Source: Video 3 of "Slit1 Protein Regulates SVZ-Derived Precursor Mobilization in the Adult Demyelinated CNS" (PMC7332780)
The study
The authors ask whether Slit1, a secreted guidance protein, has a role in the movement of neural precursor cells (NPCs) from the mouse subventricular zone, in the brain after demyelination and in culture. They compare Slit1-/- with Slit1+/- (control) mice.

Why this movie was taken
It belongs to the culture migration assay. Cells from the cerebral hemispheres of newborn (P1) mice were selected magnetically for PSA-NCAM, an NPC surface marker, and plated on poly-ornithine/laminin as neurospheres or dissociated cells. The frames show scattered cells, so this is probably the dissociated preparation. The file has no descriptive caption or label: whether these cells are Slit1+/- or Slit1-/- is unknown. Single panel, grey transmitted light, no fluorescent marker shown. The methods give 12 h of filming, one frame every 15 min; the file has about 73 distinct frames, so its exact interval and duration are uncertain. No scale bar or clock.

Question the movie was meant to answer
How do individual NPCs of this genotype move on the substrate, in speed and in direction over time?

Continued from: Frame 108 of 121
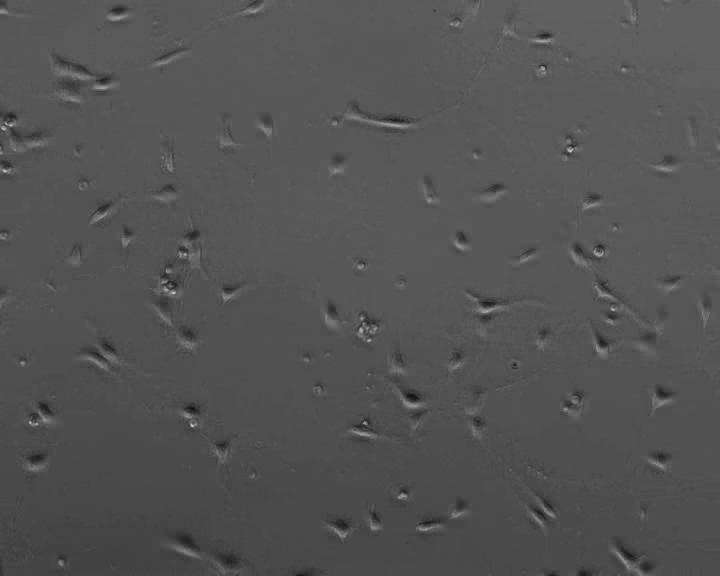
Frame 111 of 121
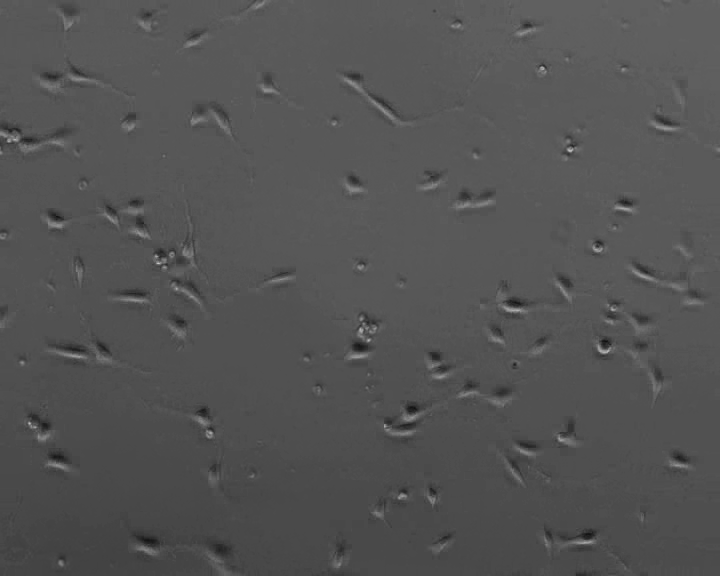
The precursors again pair division with traction. On the right, a cell that drew out a long, thin process becomes three-cornered, then withdraws its arms and a sharply rounded, refractile cell appears where its body was. This is probably mitotic entry, but no split is visible, so detachment or death remains possible.

At left, the separated debris is gathered upward into one clump. The spread cell beside it, which I thought had lost its tail, now bears a long, thin upward process, so contact changed its polarity only briefly, if at all. A neighbour crawls away from the debris, drawing out a rear process. Lower down, another cell shifts rightward and its particle moves with it, supporting attachment.

A precursor moves from beside the central cluster to its underside without visibly dragging it. Below and to its right, several cells line up in a chain, with links too recent to judge. The granule-laden cell moves down, still holding a particle.

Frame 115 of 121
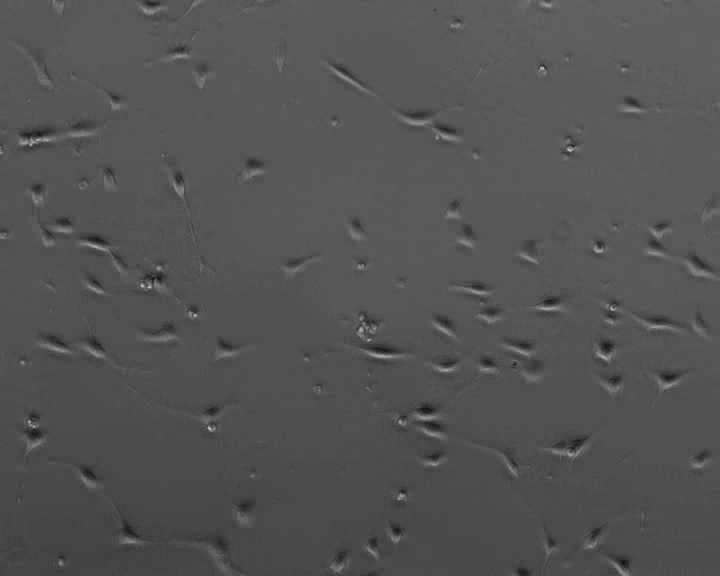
The precursor beside the packed debris at left turns its upward process into a track for its body. The body edges up it, then jumps nearly to the top, leaving a long tail where it had been resting. The arm was therefore a leading process, and the stepwise advance fits nuclear translocation by motors and myosin. The debris stays near the old site, so this cell was not tied to it, while a neighbour departs with a particle.

On the right, the rounded cell elongates and re-attaches, which argues against death or detachment. Mitosis remains likely, but cells moving in nearby make its daughters uncertain.

In the upper centre, two aligned cells draw apart while a thin process still spans them; the leader meets a third cell. The new chain below the central cluster breaks up, so its links were brief. The precursor under that cluster becomes a long spindle and shifts sideways, leaving it fixed and uncleared.

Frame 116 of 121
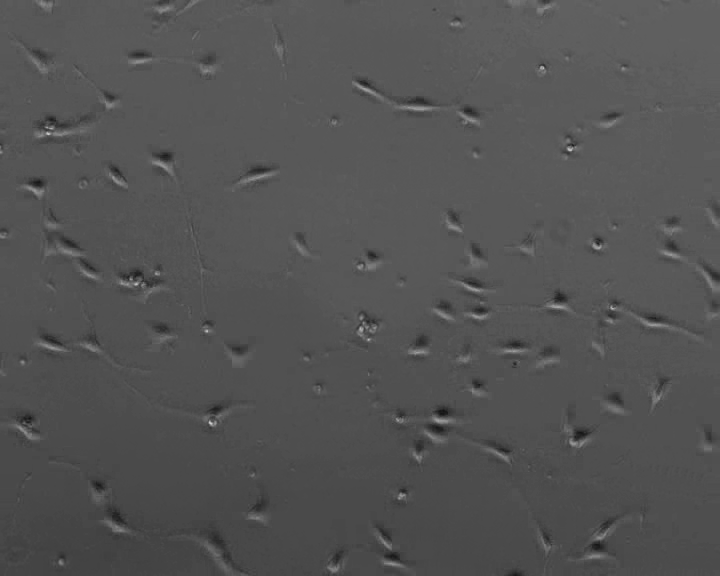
The precursors keep hauling their bodies while their rear processes stay anchored. The left-hand cell that had climbed its leading process edges on upward and spreads a broader, angular front, and its tail is now thin near the body but still lies along the old path, reaching a loose particle. Persistent rear adhesion probably explains this, and release has not caught up with advance.

Contacts shorten in some places and lengthen in others. In the upper centre, the trailing cell of the separating pair catches up as the third cell moves ahead, so all three form an end-to-end chain. At the upper left, two neighbours draw apart with a fine process still spanning them.

The spindle below the granular cluster probably moves away to the right and becomes compact, leaving a faint strand behind and the cluster uncleared. To its right, another cell turns three-cornered with processes on opposite sides, so its next heading is unsettled. The granule-laden cell holds its particle while extending a new upward process.

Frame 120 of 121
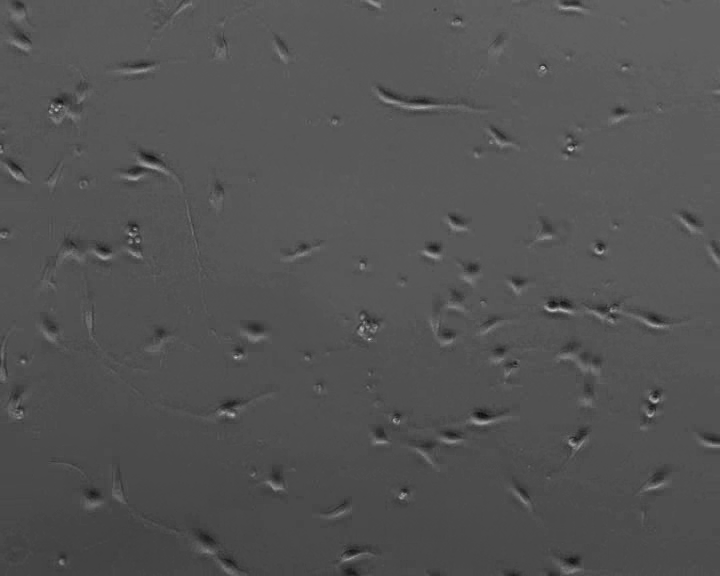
The precursors at right enter mitosis almost together, each dividing along its former axis. The three-cornered cell, which had long lateral processes, draws itself in and becomes two touching bodies along the line of those processes; a full round stage falls between images. I read its shape last time as an unsettled heading, but it was more likely preparing to divide. Further right, an obliquely elongated cell rounds up and becomes an upright doublet, its lobes in line with the earlier cell. In other adherent cells, edge retraction and retraction fibres correlate with the spindle axis [PMC4910015], and rounding itself can pass on the earlier long axis without a fixed cue [PMC7521479]; either may explain both cases. Their timing is probably coincidence.

In the upper-centre chain the leader moves off while the two behind overlap into one long profile, so contact does not bind them to a common pace. At left, a cell's body climbs its upward process over a long tail, and the packed debris rises and is restacked with a cell body at its edge, again suggesting traction. The granule-laden cell keeps its load and draws out a new process; the central cluster remains fixed.

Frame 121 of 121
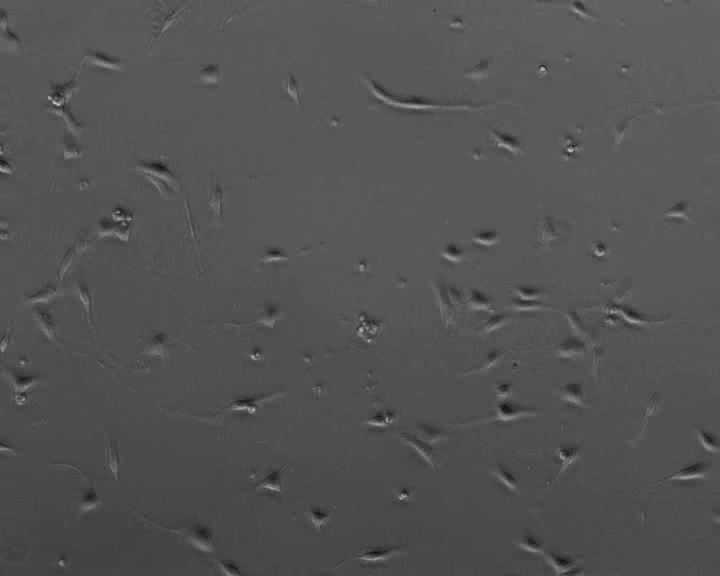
The precursors leave mitosis by flattening and regaining polarity within one frame step. The upright doublet at right gives way to thin, spread profiles along its former axis, supporting division, though two daughters are not clearly resolved. The horizontal doublet also disappears; two parallel spindles now lie just to its left and another elongated cell to its right, but neighbours moved in, so its daughters cannot be assigned.

At left, a three-cornered cell now sits directly under the packed debris, which has shifted up with it, again favouring traction. The climbing cell nearby advances over its anchored tail. At the upper left, cells link around another debris clump, while the granule-laden cell moves down with its load and the central cluster stays fixed.

The movie ends as it began: these cells are motile and dividing, with stepwise advances, frequent reversals and brief contacts, but no evident common heading. Without tracks, a known genotype or a paired control, Slit1's contribution cannot be judged.

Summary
Neural precursors gripping laminin advance in steps: the cell extends a process, moves its body along it and then releases or shortens the rear. In migrating neurons, other work attributes this to actin traction, actomyosin and dynein [PMC7490296], none of which is imaged here. Times are file frames. The file holds 73 distinct images, so the whole movie probably covers 12 h (about one image per 10 min) to 18 h.

By frame 8 cells were already moving, turning and exchanging partners. Chains formed and dissolved throughout, notably in frames 20-43 and 83-108. Trail-following appeared around frames 50-66, when cells travelled along processes laid down by others.

Division ran alongside migration. Precursors withdrew their processes, rounded up, became doublets and were replaced by attached cells (frames 8-26, 35-43, 60-73, 78-93, 101-108, 116-121). Regained motility was clearest in the presumed sisters that parted by frame 73.

One cell picked up a stationary round body around frames 31-35 and apparently carried it to the end. From about frame 98 cells at left shifted and packed loose debris, showing traction, while the central granular cluster stayed fixed. At frame 121 the cells remained dispersed and active.

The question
The movie answers this partly. Individual precursors move unevenly: some stay put, while a compact cell covered roughly 1 to 1.5 body widths per image (frames 1-8) and another jumped over two in one image (frames 113-115). Direction persists only briefly. Between successive images the mean cosine of the turn was about 0.4, and by three images later it was about 0.1, close to no memory. This comes from automatic linking, which can swap neighbours and so may understate persistence.

No common heading is evident: pooled step directions nearly cancelled (resultant 0.04, where an added drift of 5 pixels per image would give 0.25), consistent with no imposed gradient. The companion movie of dispersed cells (Video 4) likewise has no common heading, whereas cells in Videos 1 and 2 spread outward from a sphere.

Absolute speed cannot be given, because scale and frame interval are unknown. Contacts and divisions also make identities uncertain. Without known genotypes, neither this movie nor its companion says anything about Slit1's effect; labelled tracking of both genotypes is needed.

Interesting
1. Precursors follow other cells' processes (frames 50-66). The processes may serve as contact tracks, a simple relative of chain migration. Confidence is moderate, since shared substrate cues or chance could explain it. Test: compare observed following with randomised tracks, then remove PSA with endoneuraminidase or block adhesion.

2. Dividing precursors seem to keep a memory of their shape. In nine of ten doublets whose earlier shape could be read, the two lobes lay within about 30 degrees of the cell's former long axis; one, at frame 21, did not. The presumed sisters at frame 73 left in opposite directions along that axis, so it may also set first headings. Retraction fibres, or the rounding process itself, could carry the axis over [PMC4910015, PMC7521479]. Confidence is high for division and moderate for orientation, because axes were read from few cells and low-resolution images. Test: label chromatin and membrane, and plate cells on patterned laminin.

3. Precursors gather and carry debris. A round body that had not moved since frame 1 left with a cell at frames 31-35, other particles moved with cells (frames 60-83, 98-121), and some were left behind (frames 83 and 108), favouring reversible surface adhesion over engulfment for those. Confidence is high for transport, low for uptake. Test: add pH-sensitive beads or labelled dead cells, inhibit myosin, and stain carriers for lineage markers to exclude contaminating microglia.

